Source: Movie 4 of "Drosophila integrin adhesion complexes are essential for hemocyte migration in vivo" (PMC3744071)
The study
The authors film hemocytes (immune blood cells) of the dorsal patches in living Drosophila pupae in the first hours after pupa formation (APF). They use mutants and hemocyte-specific RNAi to test what integrins and other adhesion-related proteins do in these cells.

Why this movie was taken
It compares a control with knockdown of myospheroid (mys), which encodes the βPS integrin subunit. Three panels, left to right: yv control (y1 v1), mys (val 20) RNAi and mys (val 10) RNAi, two independent RNAi lines. The hml∆-GAL4 driver expresses GFP (shown in grey) and the RNAi in hemocytes. Coloured dots and lines are overlays added for manual tracking of individual cells, not fluorescence; colours only separate tracks. Spinning disc confocal, one frame every 2 min. Clocks (h:min, APF) run 03:25 to 03:53 (left), 03:17 to 03:45 (middle) and 03:15 to 03:43 (right), so 28 min each. Scale bars 10 µm.

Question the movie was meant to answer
How do the position, shape and movement of hemocytes compare between control and the two mys RNAi lines?

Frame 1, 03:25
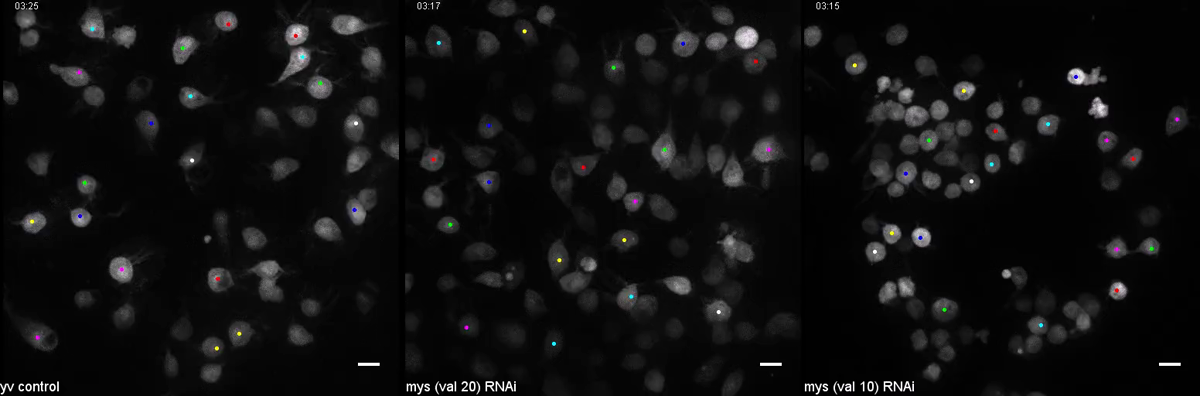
Hemocytes are macrophage-like blood cells, and the larval population includes patches that rest beneath the dorsal epidermis. In early pupae, other work shows these cells loosening from the patches and becoming motile. To hold a surface or crawl over it, a hemocyte has to couple its actin cytoskeleton to its surroundings. Integrins are strong candidates for that link: βPS pairs with an α subunit, binds extracellular matrix outside and connects through talin to actin inside. Knocking down mys in hemocytes therefore tests whether βPS is needed for spreading, spacing and crawling.

At the start, control hemocytes are mostly separate, and several are polarised, with a rounded body drawn into a tapering tail or bearing fine processes, which suggests that they are attached and pulling on a substrate. The val 20 cells are also dispersed, and many are still elongated or bear processes, so any loss of βPS function has not abolished protrusion. The val 10 cells look different: most are compact and round with few visible extensions, and many crowd together around a nearly empty area, as expected if they grip the substrate poorly. The difference between lines could reflect knockdown strength, though patch position, animal or focal depth may contribute. GFP fills the cytoplasm, so very thin lamellae may be missed, and one frame cannot show motility.

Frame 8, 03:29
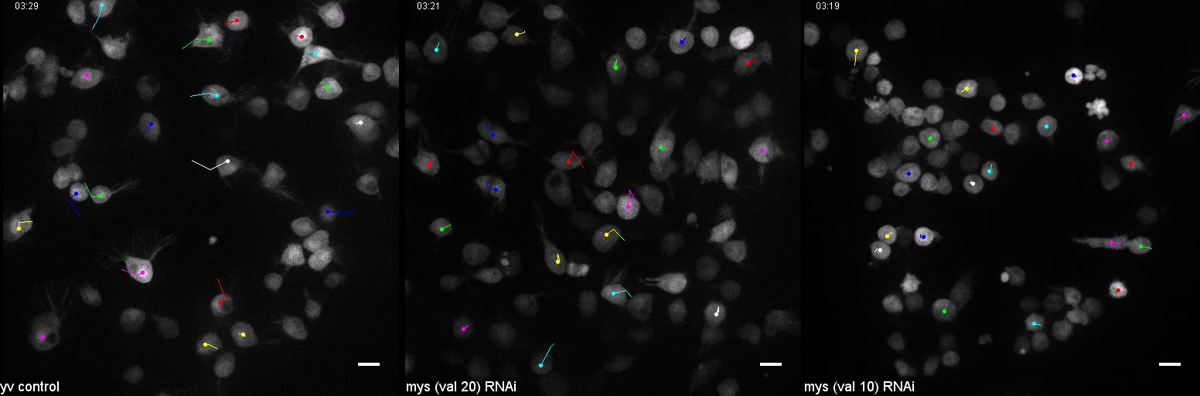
Control hemocytes are actively crawling: several move one cell diameter or more in four minutes, about 3-4 µm/min for the fastest, while neighbours head in different directions or barely move, which argues against tissue drift. In several moving cells the fine processes or tapered end point the way the cell travels, so at least some of the "tails" I described earlier are leading protrusions. Actin-driven extension followed by pulling on an adhesion would produce this pattern.

The val 20 cells mostly make shorter moves, and some double back, although a few still travel well. Perhaps they keep protruding but hold new contacts less firmly. Most val 10 cells stay round and hardly shift, as expected if traction is poor, though crowding may also restrain them. One of a connected val 10 pair stretches into a long spindle, so low βPS does not prevent large shape changes; whether it is extending actively or being pulled is unclear.

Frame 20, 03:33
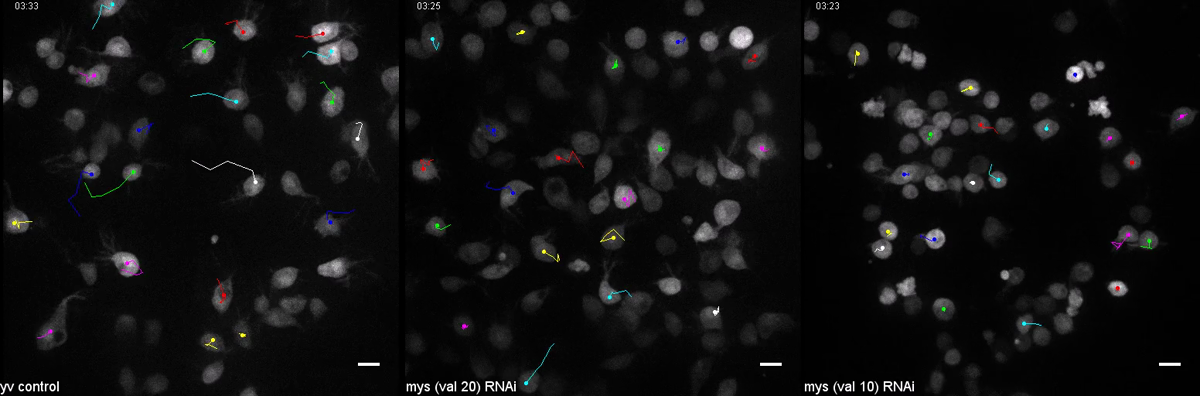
Control hemocytes are now both travelling and steering, which requires them to make new contacts and release old ones. The fastest covers about 12 µm in two minutes, then turns sharply close to a neighbour; its fine processes now point roughly along the new heading. Another cell, nearly stationary until now, elongates, puts out a brush of processes and moves that way. One long process linking a cell to its neighbour is gone within two minutes as the cell body shifts toward that neighbour. The turns could reflect contact-driven repolarisation, or simply random changes of direction.

Some val 20 cells move steadily, but another loops back toward its earlier position, so reduced βPS seems to leave protrusion and some traction intact. In val 10, the spindle shortens and becomes round again beside its partner, away from its extended tip. That end was therefore not held durably, consistent with weak anchorage, although the partner may have pulled it back. Most other val 10 cells remain round and barely move.

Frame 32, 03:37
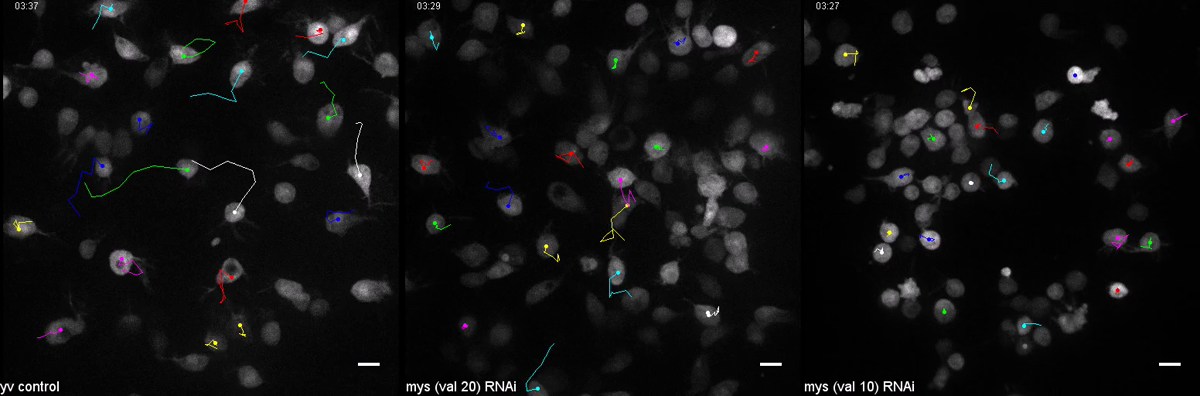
Control hemocytes repeatedly move the way their processes already point, which supports protrusion setting direction and adhesion then providing traction. One cell carries a brush of processes nearly perpendicular to its earlier path, then turns sharply and follows them over the next four minutes. Another covers about 26 µm in that time, 16 µm of it in the last two minutes (8 µm/min). Protrusion alone does not guarantee travel: a neighbour loses its tapered process and rounds up with little displacement.

In val 20, a cell with two long processes advances in their direction, and the cell that had looped back now stretches and shifts its body about 15 µm. These cells therefore still generate traction, perhaps through residual βPS or other adhesion molecules, although others extend processes with little net movement.

Most val 10 cells remain round and nearly fixed, though a few shift 6–8 µm, so motility is reduced rather than absent. Lobed, bright bodies, present among them since the first frame, change shape and position; these could be blebbing cells, small clumps or dying cells, which GFP alone cannot distinguish.

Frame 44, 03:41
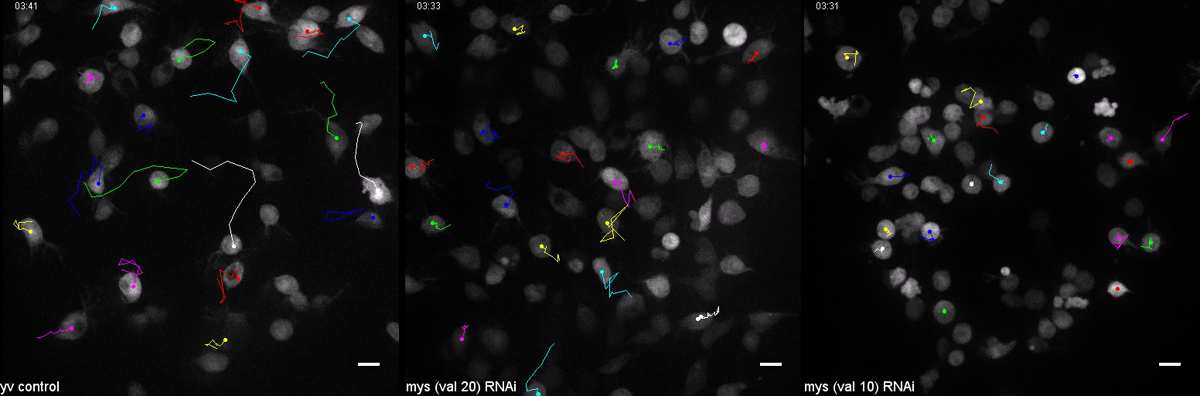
Control hemocytes are repolarising quickly, and new protrusions again come before movement. A smooth, round cell puts out branched processes within two minutes and shifts about 12 µm toward them by 03:41; another extends a tail-like process and then moves about 9 µm along it. The fast cell from the last interval has reversed, so doubling back is not peculiar to integrin loss. One tapered cell advances about 11 µm, then becomes bright and lobed, perhaps blebbing as contractility rises or contacts release. A small GFP-positive body touches the control cell now about 45 µm from its starting point and then can no longer be seen separately; engulfment or focal drift could explain that.

In val 20, the long traveller falls back about 11 µm within two minutes, and another cell goes out and back, giving little net gain. In val 10, one elongated cell travels about 10 µm, and another extends a long process but advances only about 5 µm; most stay put. Some lobed bodies there now show distinct rounded lobes that still touch one another. This fits strong blebbing as well as fragmentation, so death is not shown.

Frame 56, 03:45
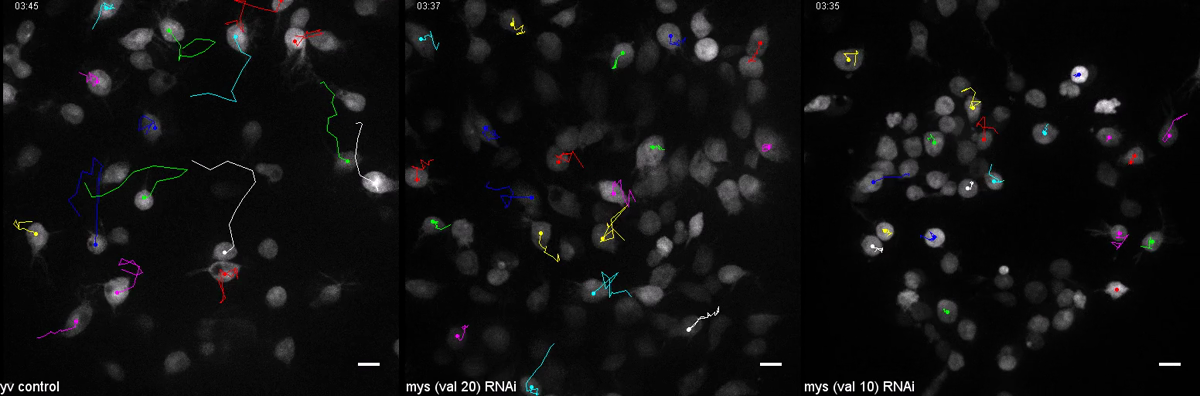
Blebbing in these hemocytes looks reversible. The bright control cell that had become lobed is smooth and tapered again by 03:45 without travelling. In val 10, a multi-lobed body near the patch edge likewise becomes smooth and tapered within two minutes, while other cells turn lobed. Cortical contraction that drives and then resorbs blebs would explain this. That val 10 body, however, lies against a dim hemocyte containing a GFP-free space, so a dying cell being handled by a phagocyte is not excluded.

In control, the long-distance traveller stalls against a neighbour, which spreads and sends processes sideways; contact may be halting it. That neighbour already held a GFP-free space before the two met. Another cell puts out a brush of processes by 03:43, yet its body moves only about 3 µm in the next two minutes. One track leaps about 30 µm in two minutes, far beyond other speeds here, so detachment or mistaken identity is likelier than crawling.

In val 20, most cells make short moves, though one track jumps about 15 µm. In val 10, the cell with the long process now moves about 8 µm along it, so protrusion-led traction survives, but most neighbours remain round and nearly fixed.

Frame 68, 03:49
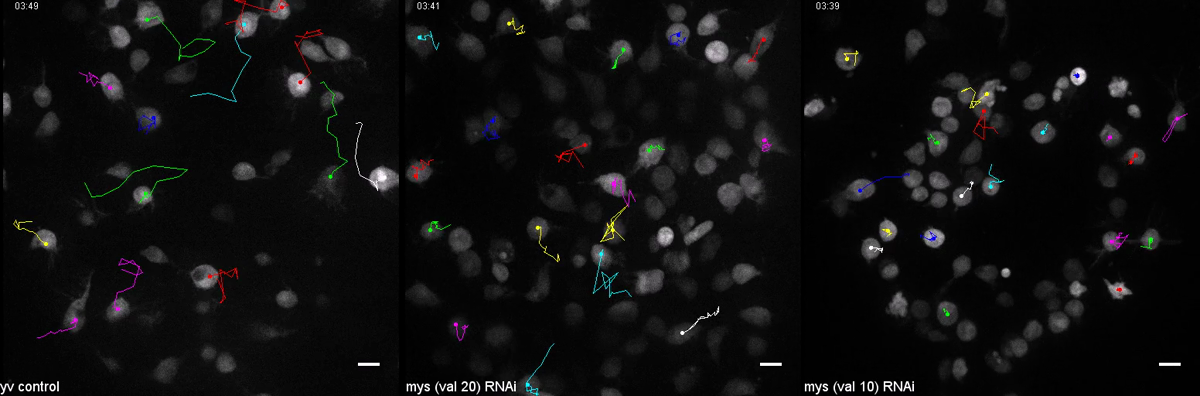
Control hemocytes can hold a protrusion for at least two minutes before moving with it. The cell whose brush had seemed unproductive at 03:45 moves about 16 µm along it by 03:47, then, now round, slows to about 7 µm in two minutes. A delay while contacts strengthen or rear adhesions release could explain the wait. Another control cell fans out and dims as it advances, probably flattening onto its substrate. The long traveller is no longer visible as a separate cell, and the neighbour it stalled against rounds up. That neighbour's large GFP-excluding space, probably a vacuole, was there before they met, so it is no evidence that the traveller was engulfed; loss from focus or detachment is simpler. The cell that leapt 30 µm also vanishes, compatible with detachment.

In val 20, one track jumps about 20 µm, then halts; detachment or mistaken identity is possible, while most neighbours make short moves. One bright spindle there becomes a smooth, processless rod about 16 µm long. In val 10, two touching bright lobes draw out into a similar rod and within two minutes are two rounded bodies again, so these cells or fragments deform almost like fluid. A few val 10 cells creep or move up to 10 µm, and one spindle becomes lobed, but most stay fixed, again indicating reduced rather than abolished traction.

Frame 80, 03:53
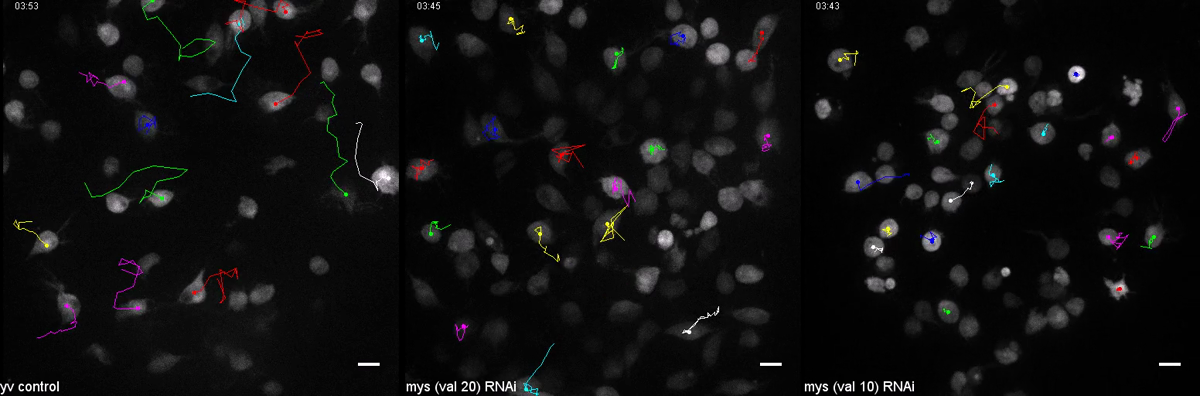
Control hemocytes turn rounding into renewed travel, so rounding looks like a pause rather than failure. One bright round cell elongates along its heading and moves about 15 µm in four minutes; another stretches sideways before moving 8 µm that way. A third is linked by a process to an approaching neighbour, then moves about 9 µm away, possibly contact repulsion, as described in embryonic hemocytes (PMC4398973). The vacuolated cell becomes tapered and its GFP-free space less distinct.

In val 20, one track swings back about 16 µm after an 11 µm excursion, though a swapped neighbour is possible, and the track that had jumped 20 µm ends. The bright rod lengthens to about 22 µm, then collapses into a rounded body trailing beads, like a thread breaking up under surface tension. In val 10, a lobed cell advances about 10 µm and becomes mostly round and smooth, while most others barely shift.

Over 28 minutes, the typical control cell ends about 21 µm from its start, against 9 µm in val 20 and 5 µm in val 10. Visible control cells also fall from about 41 to 28, while the knockdowns lose few; control cells may be leaving the imaged layer, though focal drift could contribute. βPS therefore probably helps convert protrusion into lasting displacement; val 10's rounder cells suggest stronger loss, though knockdown was not measured here.

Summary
Hemocytes crawl by extending actin-rich processes, gripping the substrate and pulling the body forward. βPS integrin probably helps those grips hold. Times are on the control clock; the val 20 and val 10 clocks read 8 and 10 min earlier. At 03:25 control cells were dispersed and often tapered or spiky, val 20 cells were dispersed with many still elongated, and val 10 cells were mostly round and crowded around a nearly empty area, with bright lobed bodies among them. By 03:33 control cells were crawling and turning in individual directions, arguing against tissue drift. The fastest control cell reached about 8 µm/min (03:35–03:37), and by 03:41 another was about 45 µm from its start. Control cells also stalled, rounded up, repolarised and moved again (03:45–03:53). Val 20 cells kept protruding but often doubled back. Most val 10 cells barely moved, although a few travelled 10–20 µm or slightly more. Visible control cells fell from about 41 to 28 by 03:53, whereas the knockdowns lost few. The val 10 void remained largely unfilled.

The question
The movie answers it partly. Motility differs most clearly: the median step in two minutes is about 3.8 µm in control, 2.4 µm in val 20 and 1.1 µm in val 10, and median net displacement over nearly the whole movie is about 21, 9 and 5 µm. The order is the same (about 11, 5 and 2 µm) when all three are compared over the same ages, 03:25–03:43 on each clock, so the small age difference does not explain it. Shape and position differ mainly in val 10, whose cells are rounder, less spread and more crowded from 03:25 onward; val 20 cells remain dispersed and about as elongated as control. Two RNAi lines sharing the motility defect support a role for βPS in turning protrusion into lasting displacement. Movement is reduced, not abolished. One field per genotype, unmeasured knockdown, tracks lost from view and possible tracking errors leave the size and cause of the differences unsettled.

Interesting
First, lobed shapes can reverse. A control cell was lobed at 03:41 and smooth by 03:45, and a val 10 body did likewise, suggesting cortical contraction rather than death. I am moderately sure for the control cell, less so for the val 10 body, which lay against a vacuolated hemocyte; another val 10 body stayed lobed throughout and may be dying. In both knockdowns, bright bodies also drew out into smooth rods and then rounded up or beaded (03:47–03:53). Myosin and membrane reporters, a caspase sensor and Rho kinase inhibition would separate these.

Second, one control cell held a brush of processes from 03:43 to 03:45 with little travel, then moved about 16 µm along it by 03:47. Adhesions may need to strengthen, or the rear release, before the body follows. Confidence is low to moderate; tagged talin with an actin reporter at seconds resolution would test it.

Third, val 10 cells rarely enter the neighbouring void, while some control cells turn or retreat near neighbours. Weak traction may impair dispersal by contact repulsion, which is reported defective in mys mutant embryos (PMC4194352), but patch anatomy could explain the void. Confidence is low; scoring collisions, matching patch regions and rescuing with RNAi-resistant mys would help.

